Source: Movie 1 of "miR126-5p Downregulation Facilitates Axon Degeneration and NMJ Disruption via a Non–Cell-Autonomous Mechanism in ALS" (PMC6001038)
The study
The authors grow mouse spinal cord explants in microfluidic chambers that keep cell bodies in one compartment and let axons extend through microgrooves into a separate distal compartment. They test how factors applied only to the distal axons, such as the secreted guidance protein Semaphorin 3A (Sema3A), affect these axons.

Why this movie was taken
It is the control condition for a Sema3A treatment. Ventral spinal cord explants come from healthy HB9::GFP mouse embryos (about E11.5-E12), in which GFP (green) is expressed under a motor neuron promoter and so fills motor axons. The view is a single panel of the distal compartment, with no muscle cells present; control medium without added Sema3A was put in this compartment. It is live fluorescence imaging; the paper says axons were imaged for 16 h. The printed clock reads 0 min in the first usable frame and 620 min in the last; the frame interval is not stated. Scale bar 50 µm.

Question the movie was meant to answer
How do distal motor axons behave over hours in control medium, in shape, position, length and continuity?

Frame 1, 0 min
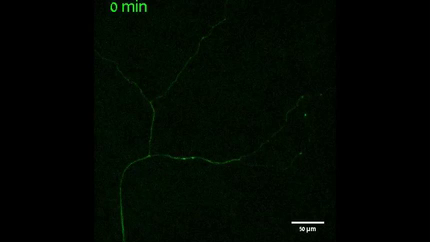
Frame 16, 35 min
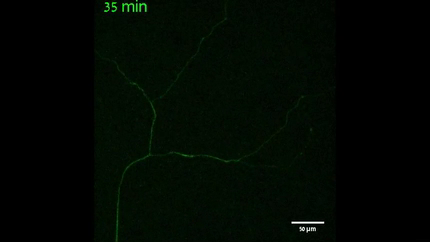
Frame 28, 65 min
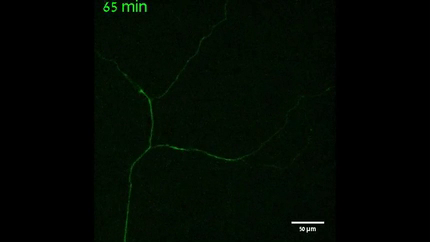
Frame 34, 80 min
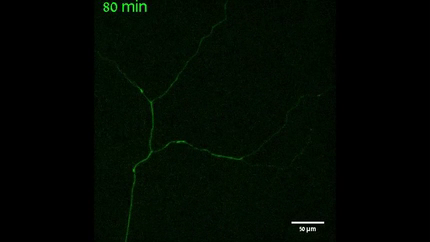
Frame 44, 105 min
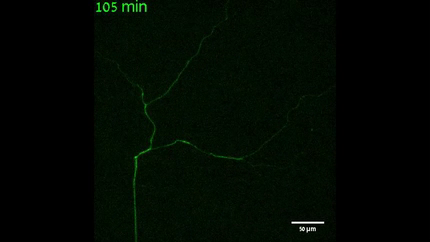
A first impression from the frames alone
The sideways arm's branch point migrates about 100 µm distally while its route to the field edge does not lengthen, which looks like zippering of untreated motor axons. Seen in frames: the branch point ends about 100 µm farther from the main junction at 620 min than at 0 min, yet the path from junction through branch point to the field edge stays near 330 µm. After 600 min it slips back about 20 µm while the arm buckles, so the motion is partly reversible. Established: neighbouring axons can zip and unzip as adhesion competes with tension. Inference: the arm is a small bundle whose daughters zip together. A branch point fixed within one axon should not travel this far without lengthening on one side and shortening on the other. If so, branch-point displacement in this assay cannot be read as growth or retraction. GFP alone cannot count axons, and detail is poor between about 195 and 435 min.

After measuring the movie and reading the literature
Fork displaced, but its branches are not continuous
In the one control field filmed, the last fork of a mouse motor axon ends over 100 µm farther out along a route of nearly unchanged length, but one original branch fades first and the final fork has a different side branch, so this movie does not establish two axons zipping together.

Two things cannot be tested here: how many axons run on each side of the fork, and what happened in the badly compressed frames 98-215. Everything below concerns one fork in one control movie; 0 of 3 other movies opened repeat it, and they are largely unsuitable.

The first reader's endpoint numbers are right. The junction-to-fork arc goes from 147 µm to 269 µm near 570-580 min and 261 µm at the end, while the whole route stays within 318-338 µm. The late slip of about 23 µm is mostly arm bending, since the arc loses only 8 µm.

The zippering reading is not supported because the partners are not continuous. The lower daughter's far segment fades to background within about two hours while the fork stays still. This looks like regression from the tip rather than merging. The advance comes mainly between about 320 and 500 min, led by a bright swelling at about 17 µm/h. Two forward processes around it were found in 2 of 22 scanned frames, one in 11 and none in 9; that scan misses faint processes, so it is suggestive only. Later a process runs ahead of the swelling, and the arm tip then falls back. The final second daughter points up and left, is first detected at frame 230, and lies on the opposite side from the original lower one.

Evidence against my reading should be weighed. A faint loop along the old upper route persists in frames 216-226, so the last side process may be old upper-route material peeling off, not a new sprout. The Y at frames 139 and 152 fits a vertex. The speed, about 0.28 µm/min, lies within published zipper speeds and below two growth cones in Movie 4. A sliding or zippering phase is therefore possible.

The constant route length does not decide: an arm following an existing track to a fixed exit gives the same sum. An attempted proof that the edge process vanished and regrew failed.

The source paper says only that control axons continue growing, and its Figure 2A shows rearranged control branches. Shaft zippering is known in olfactory explants. I favour regression, advance along a surviving track and re-forming of the fork, about 50%; partial zippering about 25%; zippering throughout about 15%. What is seen is displacement with changed daughters; the mechanism is untested. For this field, fork displacement alone should not be read as net growth.

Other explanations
1. Zippering of the same two daughters for the whole displacement, about 15%. FOR: length budget; Y with an upper and a lower limb in 2 of 22 scanned frames; about 0.28 µm/min, inside the 0.2-1 µm/min reported for zippers. AGAINST: lower daughter shortening from its tip; final second daughter on the other side; process extending ahead and tip fall-back.
2. Zippering or vertex sliding only at about 320-500 min, then re-forming, about 25%. FOR: the join with the upper process moves along it (frames 179-196); the old-route loop at frames 216-226 could be slack upper daughter peeling off the arm. AGAINST: a growth cone on a track fits the same pixels; GFP cannot count axons. Distal arm intensity versus summed daughters does not settle it: 86 against 38 (frame 54), 51 against 50 (frame 237), 72 against 36 (frame 245).
3. Codec or display artefact for the whole displacement, about 5%. FOR: smearing in frames 98-215. AGAINST: start and end are clear and the displacement is large.
4. True collateral dragged within one axon, or another cause, about 5%: not tested.

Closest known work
Nearest opened: PMC5478281 (passages), axon shaft zippering in mouse olfactory explants; vertices move at about 1 µm/min to an equilibrium, adhesion against tension, network length falls. Same: moving junctions in embryonic mouse explants. Differs: olfactory axons growing unbranched, with both zipping partners visible.
PMC4699001 (opened): abstract on 30 spontaneous zippers, 0.2-1 µm/min. Same speed range; differs in cell type and visible partners.
PMC3549987 (search abstract only): zebrafish motor axons branch first by growth cone bifurcation, then collaterals; in vivo.
PMC4624864 (search abstract only): growth cone traction, background.
What is left as new: nothing established; only an unproven possibility that motor axon shafts in this assay zip.

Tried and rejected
Tested whether the process to the field edge vanishes and regrows at frames 216-226. Single-frame strips suggested a gap refilling outward, but a path score gave 2.0 in frames 216-222 against a null mean of 0.7 (max 1.74), near the 2.5-2.7 of the first frames; a thin process may have persisted, so dropped. In that test the early-frame general nulls were contaminated by the arm; only same-column nulls are usable. In a check some nulls for frames 1-12 and 50-60 are likewise contaminated (max up to 11). GFP conservation across the fork was inconclusive. My first report called the final side daughter plainly new; a check made me narrow that. One tracing script returned nothing and was rerun.

